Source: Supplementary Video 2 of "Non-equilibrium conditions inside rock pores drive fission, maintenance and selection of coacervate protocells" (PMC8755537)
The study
The authors build an artificial heated rock pore, a thin water-filled chamber (PTFE spacer, 250 µm) with one warm and one cold wall and trapped gas bubbles. They ask how these non-equilibrium conditions affect coacervate microdroplets, membrane-free polymer droplets used as models of early cells. There are no living cells.

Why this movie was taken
It follows droplets at the gas–water interface of a bubble under a temperature gradient (warm side 34 °C, cold side 15 °C). The sample is carboxymethyl dextran (CM-Dex) with the polycation PDDA, molar ratio 6:1, 2 mM total polymer, in 10 mM Tris pH 8 and 4 mM MgCl2. A 0.1% addition of FITC-labelled CM-Dex makes polymer fluoresce, so brighter means more labelled polymer. Single grayscale panel, 5× objective, focused on the cold wall; the view is a 2D projection, so depth is not resolved. The printed clock runs from 00:00 to 04:08, apparently min:s (about 1.3 s per frame). Scale bar 100 µm.

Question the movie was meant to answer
How do the shape, size, number and position of droplets at the interface change over time, if at all?

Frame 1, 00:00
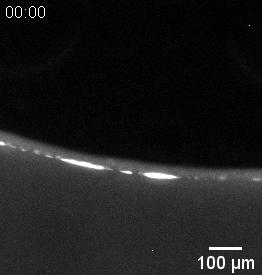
Coacervate droplets form here when the polyanion CM-Dex pairs with the polycation PDDA and the two separate from water into a dense liquid phase. They have no membrane, so surface tension sets their shape, and a free droplet should round up and fuse on contact. The bubble adds a gas–water boundary. In comparable heated pores, water evaporates on the warm side of such a boundary and condenses on the cold side, and the resulting flows carry solutes to the contact line. The experiment asks whether these forces gather, stretch, merge or split the droplets.

Labelled polymer is already concentrated at the interface: the gas is dark and the bulk water only dimly fluorescent, while bright coacervate lies in a row along the bubble's edge. The two largest bodies, roughly 140 and 105 µm long but only about 15–20 µm wide, taper at both ends along the boundary, with a body of about 40 µm between them and much smaller ones on either side. Such shapes suggest that wetting or interfacial flow is opposing the rounding, though a single frame cannot separate these. The grey band between droplets and gas is probably the meniscus curving through the chamber's depth, seen in projection.

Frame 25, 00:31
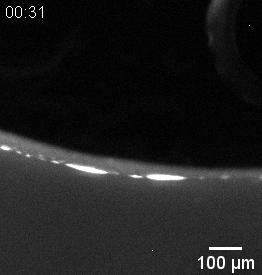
The coacervate droplets are being carried along the interface at different rates, so they are drawing together but have not yet fused. The mid-sized droplet closes steadily on the second large body: the gap shrinks from about 35 to 15 µm, while the gap to the other large body widens from about 55 to 73 µm. Uniform drift cannot explain this, so local interfacial flow or capillary attraction is probably acting. Both large bodies stay elongated for the whole half minute, which argues against a brief deformation caught while relaxing.

The row moves away from the gas as the grey band widens, though the band's gas-side edge barely moves. This fits a meniscus moving at the cold wall while its far edge stays put. At 00:24–00:26 the stretch beyond the second body instead snaps about 15 µm toward the gas within one or two frames, with a trace of haze in the gas beside it; condensed water joining the meniscus there is a possible cause.

Faint curved rims, probably outlines of drops condensed on the cold wall, lie in the gas from the start, and a much brighter one appears from 00:23. Its signal suggests contact with polymer-bearing water, although refracted light is possible.

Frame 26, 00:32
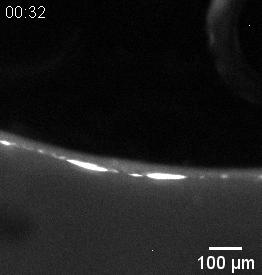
The contact line carrying the coacervate suddenly reverses, moving back toward the gas and taking the droplets with it. In about 1.3 s the droplet at the far end shifts about 16 µm, the nearer large body about 10 µm and the other large body only about 3 µm. The grey band narrows most where the droplets move most, while its gas-side edge barely shifts, which supports the idea that the meniscus slides at the cold wall. So uneven a jump suggests a local disturbance, with contact-line depinning or condensed water joining nearby as possible causes.

The small droplets beside the larger body are rearranged and blurred into faint streaks, too quickly to match one by one, so fusion cannot be claimed. Both large bodies keep their length and taper, and the narrow gap beside the second stays near 15 µm.

A faint dark patch, roughly 100 µm across, also appears in the bulk water at that end. It may be polymer-poor condensate entering the solution, or an out-of-focus shadow.

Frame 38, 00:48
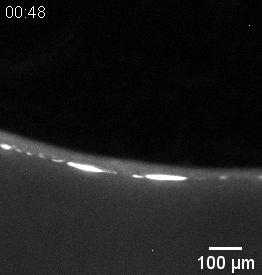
The coacervate line is sliding back away from the gas, undoing most of its sudden jump. The far-end droplet regains roughly 12 of its 16 µm over 16 s, while the second large body moves only about 4 µm. The grey band widens again as its gas-side edge holds still, so a fast disturbance followed by slow meniscus recovery fits best.

The dark bulk patch fades within about 5 s. If it was dilute condensate, flow must have mixed it, since polymer diffusion across 100 µm would be much slower. The rim in the gas broadens, then vanishes between 00:37 and 00:40. This suggests a condensed drop merging or draining out of view, and the contact line does not jump in response.

The streaks beside the first large body resolve into a row of separate small droplets. That body's bright core shortens slightly, and its tail now appears to reach its small neighbour, perhaps an early connection. The mid-sized droplet closes to about 10 µm from the second large body, still without clear fusion.

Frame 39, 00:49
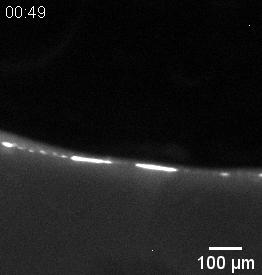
The contact line snaps toward the gas again, and the jump probably brings neighbouring coacervate droplets into contact and fusion. Within about 1.3 s the second large body moves roughly 30 µm toward the gas and the first more than 20 µm, against about 7–9 µm for droplets farther out. This jump is therefore centred between the two large bodies rather than at the far end. The grey band there nearly closes while its gas-side edge moves only a few µm, again fitting a meniscus sliding at the cold wall. A faint haze appears in the gas beside the second body, and a dark patch appears in the bulk over 300 µm away in front of the same stretch. Both fit condensed water joining here, although no drop outline is seen merging.

The mid-sized droplet is no longer separate: a single body now spans most of its place and that of the second large body, yet is only about 127 µm long, versus 166 µm for the pair. The first body's thin tail has also given way to a short, bright tip. Both changes suggest fusion followed by partial retraction under surface tension, though overlap in projection remains possible. The small droplets beside the first body stay separate.

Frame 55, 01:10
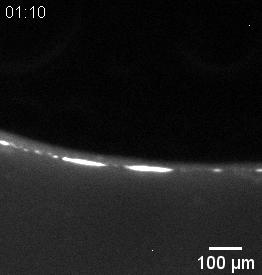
The fused coacervate body holds together and is drawn out again instead of rounding. It lengthens steadily from about 127 to 145 µm over 20 s and regains its tapered ends, with no neck or re-splitting. That supports fusion over overlap, and shows that wetting or interfacial stretching still outweighs surface tension. Both large bodies travel about 22 µm along the boundary with the row, so their centres keep their spacing. The gap between them narrows, from about 72 to 60 µm, mainly because they lengthen; faint material lies in it, but nothing bridges it.

The contact line slides slowly away from the gas at the first body, where the grey band widens again. Beyond the second body it jumps toward the gas at 00:58, shifting the small droplets there by about 15 µm. Here the gas-side edge advances too, so it is not always pinned. A haze stands in the gas beside this stretch in that frame and is almost gone in the next, and a dark patch appears in the bulk in front of it, so condensed water has probably joined the meniscus. Deeper in the gas a small faint rim grows, vanishes at 01:08 and is replaced by a broader one by 01:10. These are probably condensed drops merging with each other, away from the meniscus.

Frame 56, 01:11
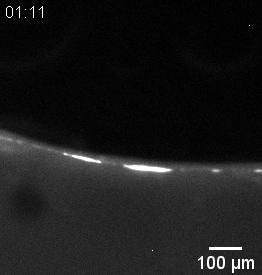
The far end of the contact line jumps toward the gas again, dragging and thinning the coacervate there while hardly disturbing the rest. Within about 1.3 s the line moves roughly 13 µm among the small droplets and 11 µm at the first large body, but barely at all at the second. The grey band narrows, because its gas-side edge moves only a few µm at most.

The first body's bright core becomes visibly slimmer and shortens from about 130 to 90 µm, joined by a thin neck to a small tip. That may be flow pulling out a tail, perhaps an early step toward splitting, or a neighbour just touching. The small droplets become faint streaks. The bright end droplet also thins to a streak near its former place along the boundary, leaving a diffuse glow where it had been; stretching or tilting out of focus could both do this.

A dark bulk patch about 90 µm wide returns, as in the 00:32 jump, lying about 170 µm from the line in front of the stretch that jumped. A thin haze also lines the gas at that end. Together these favour polymer-poor condensate entering here, although the drop outlines farther into the gas persist, so the source itself is not seen.

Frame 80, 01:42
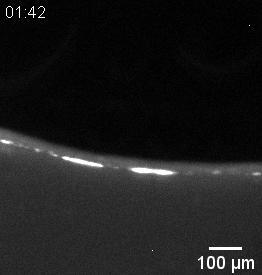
The contact line slowly recovers from its jump, and the coacervate regathers rather than coming apart. The first body is a single bright rod again by 01:16, its neck filled in, and stays near 125 µm long. That weakens the earlier suggestion that it was starting to split; the jump probably stretched it briefly, or it absorbed the adjoining tip. Both large bodies move about 10 µm away from the gas as the grey band widens and its gas-side edge barely shifts. The dark bulk patch moves about 50 µm away from the interface as it fades, and is gone by 01:21; such drift suggests a parcel of dilute water rather than a fixed shadow. The end droplet thickens and brightens again in place, and the nearby streaks resolve into separate small droplets, so their thinning was reversible.

The second body shortens by about 10 µm, mostly by 01:21, and the gap between the pair widens by more than 10 µm. Near 01:42 a shallow waist appears midway along it. Uneven interfacial flow or wetting may be pinching it, perhaps toward division, but both lobes remain joined.

In the gas at the far end, a drop outline that had hardly changed until about 01:16 advances roughly 60 µm toward the meniscus. It is probably condensed water collecting on the cold wall.

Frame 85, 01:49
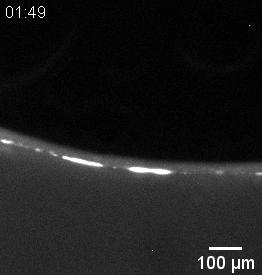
A smaller, faster jump of the contact line at 01:44 pushes neighbouring coacervate apart along the boundary. The second large body moves about 5 µm toward the gas and about 8 µm toward the first body, while the small droplet on its other side moves roughly 8 µm the opposite way; the first body barely stirs. This divergence suggests liquid briefly spreading outward from near the second body, followed by only partial recovery of the line by 01:49.

A faint dark patch about 90 µm wide appears in the bulk with the jump, directly in front of the second body, as patches have accompanied earlier jumps. It starts well over 200 µm from the contact line, then drifts slowly farther out as it fades, leaving only a trace by 01:49. That placing and motion suit a small jet of polymer-poor condensate entering at the meniscus better than a fixed shadow, though its entry is not resolved.

The second body stretches slightly during the jump, then returns to about 130 µm. Its waist persists without clearly deepening, so division is not under way yet.

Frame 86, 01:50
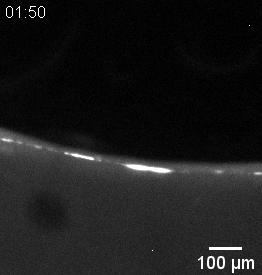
The contact line jumps toward the gas again, this time centred on the first coacervate body, which thins and is partly drawn into tails. In about 1.3 s that body moves roughly 15 µm and the second about 5 µm, while droplets farther out move about 9 µm or less. The grey band narrows most at the first body, although its gas-side edge also advances a little exactly there. That body's bright core shrinks from about 125 to 70 µm, with fainter beads at both ends. Earlier thinning reversed, so this is probably transient stretching or tilting out of focus, not division. The second body lengthens by several µm, with a thin tail extending toward the first but not clearly reaching it.

A faint haze appears in the gas beside the first body, probably condensed water meeting the meniscus there. A dark bulk patch about 100 µm wide appears too, some 180 µm from the line and roughly in front of that body, repeating the pattern of earlier jumps. Polymer-poor condensate shot into the bulk is the likelier reading, though its path from the meniscus is not seen.

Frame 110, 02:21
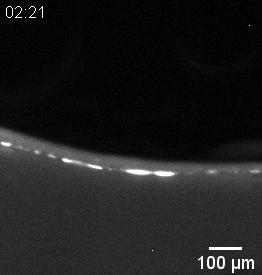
The two large coacervate bodies are now being drawn toward division, during the slow recovery of the contact line rather than during a jump. The first body is again one continuous rod about 115 µm long by 01:55, so its thinning at 01:50 was transient. From about 02:11, however, its middle fades until two bright ends are joined only by a dim strand. The second body's waist deepens steadily into a thin neck between lobes of about 75 and 60 µm; separation is not resolved, and the neck stays clearly brighter than its surroundings.

Meanwhile the first body slides about 20 µm away from the gas and the second about 14 µm, as the grey band widens. The receding meniscus and uneven interfacial flow are probably stretching polymer from the middle toward the ends, with surface tension perhaps then pinching the neck.

At 02:21 droplets beyond the second body jump about 20 µm toward the gas as a broad faint haze appears there, probably condensed water meeting the meniscus. No dark bulk patch is in view, but this stretch lies at the edge of the field, so one could be missed. At the far end, the condensed drop's outline has crept to about 80 µm from the meniscus.

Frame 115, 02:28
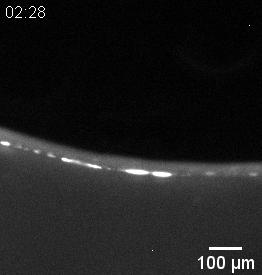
The contact line beyond the second coacervate body relaxes after its jump, while the second body stays necked without dividing further. The droplets there slide about 6–9 µm back away from the gas as the haze vanishes within a few seconds, its water probably having joined the meniscus or drained. Those droplets also dim and blur, which may be partial loss of focus rather than dissolving.

The second body's two lobes are still joined by a narrow strand about as bright as at 02:21, so the neck has not measurably thinned in these seven seconds. Their centres do not separate; the far lobe even drifts slightly toward its partner. Nothing is visibly pulling the lobes apart, and either slow pinching or re-fusion remains possible.

The first body's middle does not break either: its thin strand looks somewhat more continuous than at 02:21. Polymer may be flowing back into it, so this body's division is less certain than the earlier note implied.

In the gas at the far end, the outline of a large condensed drop, present since the start and lately creeping forward, comes within about 65 µm of the meniscus by 02:26. At 02:28 it blurs and all but disappears, so that drop is probably spreading or merging.

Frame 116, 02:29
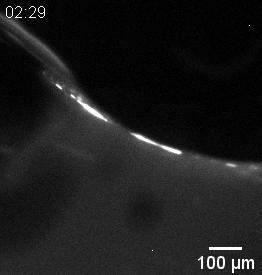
A large condensed drop has very probably merged with the meniscus, pushing the gas boundary back and carrying the coacervate with it. The drop outline that faded at the far end a frame earlier lay in just the region that is now flooded. Within about 1.3 s the gas-side edge advances more than 300 µm there. The first body moves about 165 µm and the second about 90 µm. Much of the flooded region is nearly as dark as the gas, as is a broad area of bulk below it, with a wedge of ordinary fluorescent water between them, as expected if polymer-poor condensate were entering. This is the strongest support yet for that reading. A separate round dark patch, about 200 µm from the line and in front of the second body, resembles those of earlier jumps. Short faint streaks remain close to where the first body and the end droplet had been, probably coacervate left on the wall.

Neither body breaks. The first becomes one continuous spindle, about 110 µm long, its dim middle filled in. The second is stretched, its lobe centres moving from about 74 to 90 µm apart, and the thin neck between them survives without filling. The sudden pull therefore did not complete the division. The small droplets are too rearranged to match reliably.

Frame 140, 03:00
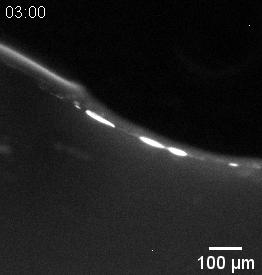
The second coacervate body first refills its neck, then returns to the brink of division as the disturbed meniscus settles. By 02:30–02:32 the neck becomes nearly as bright as the lobes, so the near-division was reversible. A waist shows again at 02:34 and deepens progressively; by 03:00 plump lobes about 82 and 63 µm long meet at a narrow, dim neck. The whole body shortens by about 10 µm meanwhile, so it is not simply being pulled apart: polymer is probably draining from the neck into the lobes under surface tension.

The first body stays whole, becoming shorter (about 112 to 97 µm) and thicker. At the far end the gas boundary falls back, quickly then slowly. The round dark patch fades by about 02:39 and the broad dark bulk area mostly recovers by 02:45, but the flooded strip stays far darker than the bulk until then and reaches only about two thirds of its brightness by 03:00. Polymer-poor water thus lingers beside the coacervate for at least half a minute. The streaks along the old contact line do not move, supporting residue on the wall rather than mixing fluid. Beside the first body, a small bright droplet fades into faint specks by 02:45. Dilution by condensate may be dissolving it, though breakup or defocus could look similar.

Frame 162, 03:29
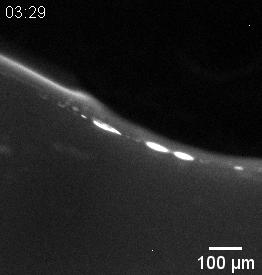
The second coacervate body comes closer to division than before, during a mostly quiet spell. Its neck thins and dims smoothly, and by 03:29 the two lobes, about 71 and 61 µm long, are joined only across a dim stretch of roughly 18 µm. A strand there is still distinctly brighter than the water on either side, so rupture has not been shown. The lobe centres stay about 84 µm apart while the larger lobe shortens. Polymer is thus probably draining from the neck and surface tension pinching it, with little stretching needed; earlier near-divisions reversed.

One small jump interrupts this at 03:12: the first body moves about 6 µm toward the gas and the second only 1–2 µm, with a faint dark patch in the bulk. The neck hardly changes, so a jump this small and distant does not refill it.

Otherwise the gas boundary at the far end keeps falling back, by about 30 µm, and the row slides along the interface, the first body fastest. That body stays whole at about 90 µm, though its gas-facing edge becomes uneven. The specks beside it spread into a chain of separate droplets, some faint and ring-like. This weakens the earlier dissolution reading: defocus or breakup explains much of that fading, although partial dilution remains possible. The flooded strip has nearly regained the bulk's brightness.

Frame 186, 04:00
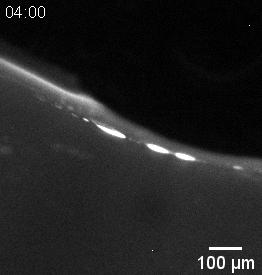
The second coacervate body stays necked but does not finish dividing, because a jump partly refills its neck. At 03:34 the droplet beyond it moves about 10 µm toward the gas and the lobes less; the dim stretch between the lobes shrinks from about 19 to 9 µm and the strand brightens, although the lobe centres stay about 85 µm apart. The neck then thins again, back to about 19 µm by 04:00, with the strand still visible. Division therefore remains reversible here, and the steady spacing argues against strong stretching of the pair.

Two more jumps follow. At 03:42 the first body moves 6–9 µm toward the gas and the far-end boundary up to 10 µm. At 03:56 the second body moves about 5 µm, and a dark patch in front of it drifts outward and fades, as after earlier jumps.

The first body is being drawn out again. It lengthens from about 93 to 100 µm and sends a thin tail toward its small neighbour, without clear contact. Meanwhile it slides along the boundary, then away from the gas as the grey band widens, so the receding meniscus is probably stretching it.

The far-end gas boundary falls back only about 10 µm in all, since jumps offset a recovery that otherwise continues at about 1 µm per second. A faint haze in the gas there, clearer from 03:50, is probably condensate.

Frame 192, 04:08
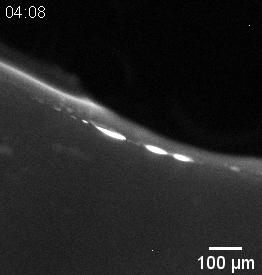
The coacervate stays necked and stretched while the receding meniscus carries the whole row slowly away from the gas. The second body's two lobes keep their centres 80–85 µm apart and move together toward the first body; a strand distinctly brighter than the water beside it still joins them. The first body stays near 100 µm and moves about 6–9 µm, mostly away from the gas, so the gap between it and the nearer lobe narrows by about 7 µm. A faint thread lies in that gap, but there is no fusion. The outermost droplet moves about 10 µm and dims, perhaps from defocus.

The far-end gas boundary retreats smoothly by about 10 µm in 8 s, as it did between the earlier jumps. The haze beside it barely moves, so this condensate has not visibly joined the meniscus. Elsewhere in the gas a condensed drop's long-standing outline blurs away at 04:05 and reappears at 04:07 almost 200 µm nearer the meniscus, beyond the second body. Drops have probably merged into a larger one, but the contact line has not jumped in response.

Over the movie, then, droplets probably fused, stretched, and in one case were drawn nearly in two. Their lasting elongation argues for sustained wetting or interfacial forces, with abrupt meniscus jumps rearranging them.

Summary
CM-Dex and PDDA separate into membrane-free coacervate, which here collects along the bubble's gas–water boundary. Surface tension should round the droplets, yet the large bodies stay elongated throughout, so wetting or interfacial flow probably opposes it. The meniscus repeatedly jumps toward the gas (13 times by measurement, including 00:32, 00:49, 01:11, 01:50, 02:29 and 03:34), then usually recovers slowly. Condensed water is the probable trigger: haze appears in the gas at many jumps, and dark patches appear in the bulk in front of most of them and, where tracked, drift away as they fade. Before the largest jump, the outline of a condensed drop crept toward the meniscus and vanished one frame ahead of the flood.

At 00:49 a jump probably drove the mid-sized droplet into the second large body. The fused body gained a waist by 01:42 and a thin neck by 02:21–02:28. At 02:29 the largest jump flooded former gas with dark, probably polymer-poor water and carried the large bodies 90–165 µm; the neck refilled at 02:30. The waist returned by 02:34 and thinned to a dim strand by 03:29. A jump at 03:34 partly refilled it, and it thinned again by 04:00, with a strand still visible at 04:08. The first body was stretched and nearly interrupted around 02:21, but stayed whole.

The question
The movie answers partly. Shape varies between rods, spindles and necked bodies (00:00, 01:49, 02:29). Number falls by probable fusion at 00:49. It would rise again if the necked body divides, but rupture is not shown: the movie begins with three sizeable bodies and ends with two, or three if the strand is already broken. The first body ends shorter and thicker, about 100 versus 140 µm; the two lobes of the other are about 71 and 61 µm at 03:29. Position shifts along the boundary and, mainly at 02:29, toward the former gas region. Small-droplet counts and volumes stay uncertain in projection. Without an isothermal control, this movie cannot attribute the changes to the temperature gradient.

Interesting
1. Necking advances in quiet spells, and some jumps undo it: the neck refilled after 02:29 and partly at 03:34, whereas the small jump at 03:12 left it alone. Between jumps it thinned without the lobes separating, so surface tension may finish what flow starts. Moderately sure, from one body. Test: impose controlled meniscus displacements and image necks confocally.

2. Fusion joined unequal bodies (about 40 and 105 µm), but the lobes that formed later are nearly equal. Fusion followed by fission, if the strand breaks, could therefore redistribute contents between protocells. Fairly sure of the lengths, unsure of volumes or mixing. Test: follow differently labelled droplets through both events, with photobleaching to measure internal mixing.

3. Jumps seem to inject polymer-poor water. The dark patches are about 100 µm wide, lie in front of the stretch that jumped and, where tracked well, move away at a few µm per second; two jumps at the field's edge showed none. After 02:29 the flooded strip stayed dim for tens of seconds, while small droplets beside it faded and later looked ring-like. Injection: moderately sure. That dilution partly dissolves or hollows coacervate: low confidence, since defocus could mimic fading. Test: add an inert tracer dye, image from the side, and inject buffer beside droplets at constant temperature.

